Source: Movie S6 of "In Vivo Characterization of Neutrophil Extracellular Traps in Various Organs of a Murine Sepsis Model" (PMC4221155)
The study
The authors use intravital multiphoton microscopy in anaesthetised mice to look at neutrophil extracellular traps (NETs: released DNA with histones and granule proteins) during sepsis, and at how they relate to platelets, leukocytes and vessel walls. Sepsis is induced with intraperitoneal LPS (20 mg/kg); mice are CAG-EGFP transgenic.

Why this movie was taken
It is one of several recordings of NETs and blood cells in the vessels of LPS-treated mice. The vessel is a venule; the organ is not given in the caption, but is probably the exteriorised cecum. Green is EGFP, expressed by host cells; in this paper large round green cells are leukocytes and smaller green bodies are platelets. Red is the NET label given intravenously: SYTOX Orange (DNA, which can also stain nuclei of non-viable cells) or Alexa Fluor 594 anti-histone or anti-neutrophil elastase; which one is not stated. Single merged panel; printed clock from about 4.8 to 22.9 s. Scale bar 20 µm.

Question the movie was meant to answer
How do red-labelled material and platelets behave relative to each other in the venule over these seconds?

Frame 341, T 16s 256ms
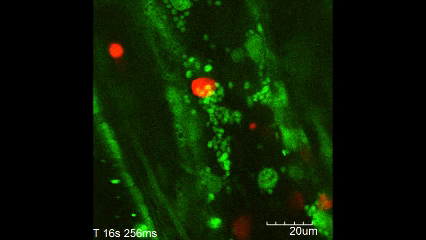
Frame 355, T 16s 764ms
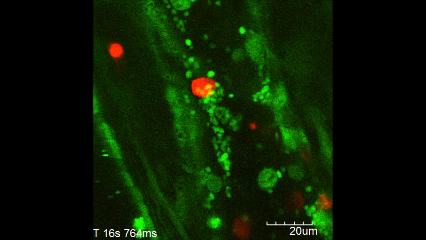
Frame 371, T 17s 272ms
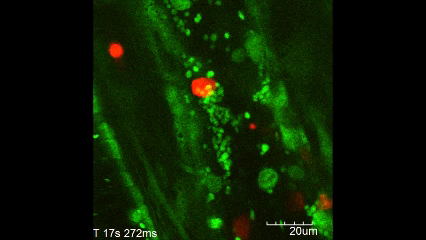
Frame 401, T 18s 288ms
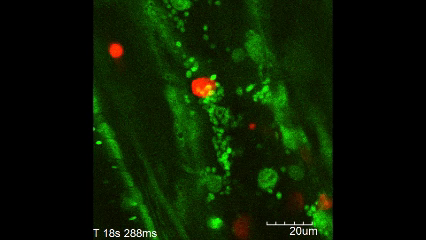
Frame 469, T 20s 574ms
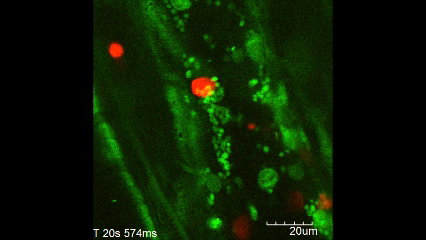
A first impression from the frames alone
A large EGFP-bright body moves in the opposite direction to venule flow along the neighbouring channel's wall. Seen: a diffuse EGFP-bright body, much larger than a platelet, is conspicuous at the downstream image margin at 16.8 s. It then lies progressively farther toward the venule's upstream end at 17.3 and 17.8 s, about 10 µm in roughly 1 s, and moves little by 18.8 s as it dims. The notes do not mention it. Inference: a leukocyte may be rolling or sliding in a parallel vessel whose flow opposes the venule's, then slowing or leaving focus. The speed is too high for ordinary leukocyte crawling. Established knowledge: arterioles and venules often run as countercurrent pairs.

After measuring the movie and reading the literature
A cell rolls along a neighbouring vessel's wall
In a vessel beside the filmed venule of a septic mouse, one green body, probably a white blood cell, moves along the wall for about 50 micrometres at roughly 7 micrometres per second, opposite to the venule's flow, probably because blood in that second vessel runs the other way.

The dark channel at the lower left of Movie S6 is a second perfused vessel, and one bright green body does travel along its wall. The file repeats frames, leaving about 71 scans at 0.254 s. The body enters at the lower margin near 15.5 s and can be followed to 22.9 s as one oblique kymograph line. It covers about 54 um at a steady 6.8 um/s, with one forward hop of about 14 um near 19.5 s. The first reader thought it had nearly stopped by 18.8 s. It had not; it only dimmed, probably by leaving the focal plane. The field is still to within 0.35 px.

The venule's flow is downward, judged from one red fragment, so the body moves the opposite way. Whether the neighbour's blood also flows that way cannot be read directly, because it crosses the field too fast to follow. The raster scan gives an indirect answer: cells moving against the scan look flattened (PMC6610068). Bodies in the neighbour have a median height/width of 0.73 (n=96), against 1.24 in the venule (n=338), and flatten further from the wall. One large free-flowing cell is flattened and sheared about as upward flow predicts. Against this, small-body tilt showed no direction (27 of 52 as predicted; 11 of the largest 26), and static platelets measured 1.29, so the venule bodies are not demonstrably stretched and the scan direction is assumed. My rough flow estimate of 0.3-0.4 mm/s also exceeds the paper's septic averages. Opposing flow remains the best reading, not a measured fact.

The likeliest body is an EGFP-positive leukocyte rolling downstream in its own vessel. Its half-maximum diameter, about 5 um, is small for a leukocyte, and bright spots ride on it, so a sliding platelet aggregate is a serious rival. No cell or vessel marker is available. Wall rolling is clear in one of four other time-lapse movies (S5, 4.3 um/s); opposing flow was testable in none.

The paper uses this movie for platelets on NETs. Fig 5-i, its only linked figure, shows the field before the event, and the passages examined do not mention it. The behaviour is textbook: after LPS, leukocytes roll in mouse mesenteric veins at 7.3 um/s (PMC3919751). Only an arteriolar identity would be surprising (PMC5438556), and the wall shows no measurable muscle banding. The finding is real, ordinary and of low novelty.

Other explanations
1. Platelet aggregate or platelet-coated cell sliding on the wall: about 25%. For: diameter about 5 um, bright spots on the body at 17-18.5 s. Against: otherwise round and smooth.
2. Different objects brightening in turn: about 3%. Against: one diffuse body per scan and a single kymograph line. For: the hop at 19.3-20.1 s, beside a platelet clump.
3. Tissue motion: under 1%; drift at most 0.35 px.
4. Flow in the venule's direction, with the body crawling upstream: about 5%. Speed far exceeds crawling (established knowledge). Downward flow above twice the scan speed would also compress bodies; only one cell's shear argues against it.
5. Transient reversed flow: about 5%. The paper reports to-and-fro flow in cecal venules; the track is forward-only for 7 s.
6. The vessel is an arteriole (a question about the vessel, compatible with the main reading): about 20%. Beaded wall by eye, but no positive periodic peak in the wall autocorrelation.
Rivals overlap and do not sum to one.

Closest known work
Nearest: PMC3919751 (passages opened). After LPS, leukocytes roll in mouse mesenteric veins at 7.3+-0.4 um/s. Same: LPS, gut-associated mouse vessels, nearly the same speed. Differs: population data in identified veins, no paired view. Left as new: only that one such body is visible in the vessel beside this thrombosed venule, moving against the venule's flow.
PMC2246221 (passages opened): rolling rises in septic mouse cremaster venules (61.6 v 8.5 cells/min); different tissue and model.
PMC5438556 (passages opened): rolling restricted to DARC+ venules and absent from arterioles in mouse skin; favours a venule here but was not tested under LPS in cecum.
PMC6610068 (passages opened): apparent size depends on scan direction relative to flow, shown for line scans of red cells.
PMC1550823 (search abstract only): leukocyte and platelet rolling in septic rat liver.

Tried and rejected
Tilt of small bodies as a direction test: no signal, and the larger subset leaned slightly the wrong way (11 of 26). Static platelets as a stretch control: 1.29, not different in sense from the venule's 1.24, so stretching was not shown. Wall banding as an arteriole test: no periodicity. The first peak tracker was captured by platelets near 19.56 s and by clock text before 16 s; it was replaced by a line-constrained track that uses a predicted path, so the kymograph is the independent check. A single speed for the whole track (8.25 um/s) was rejected because of the hop. S5 tracks after about scan 86 are field shifts. Searches for arteriolar rolling and countercurrent pairs found no direct match.

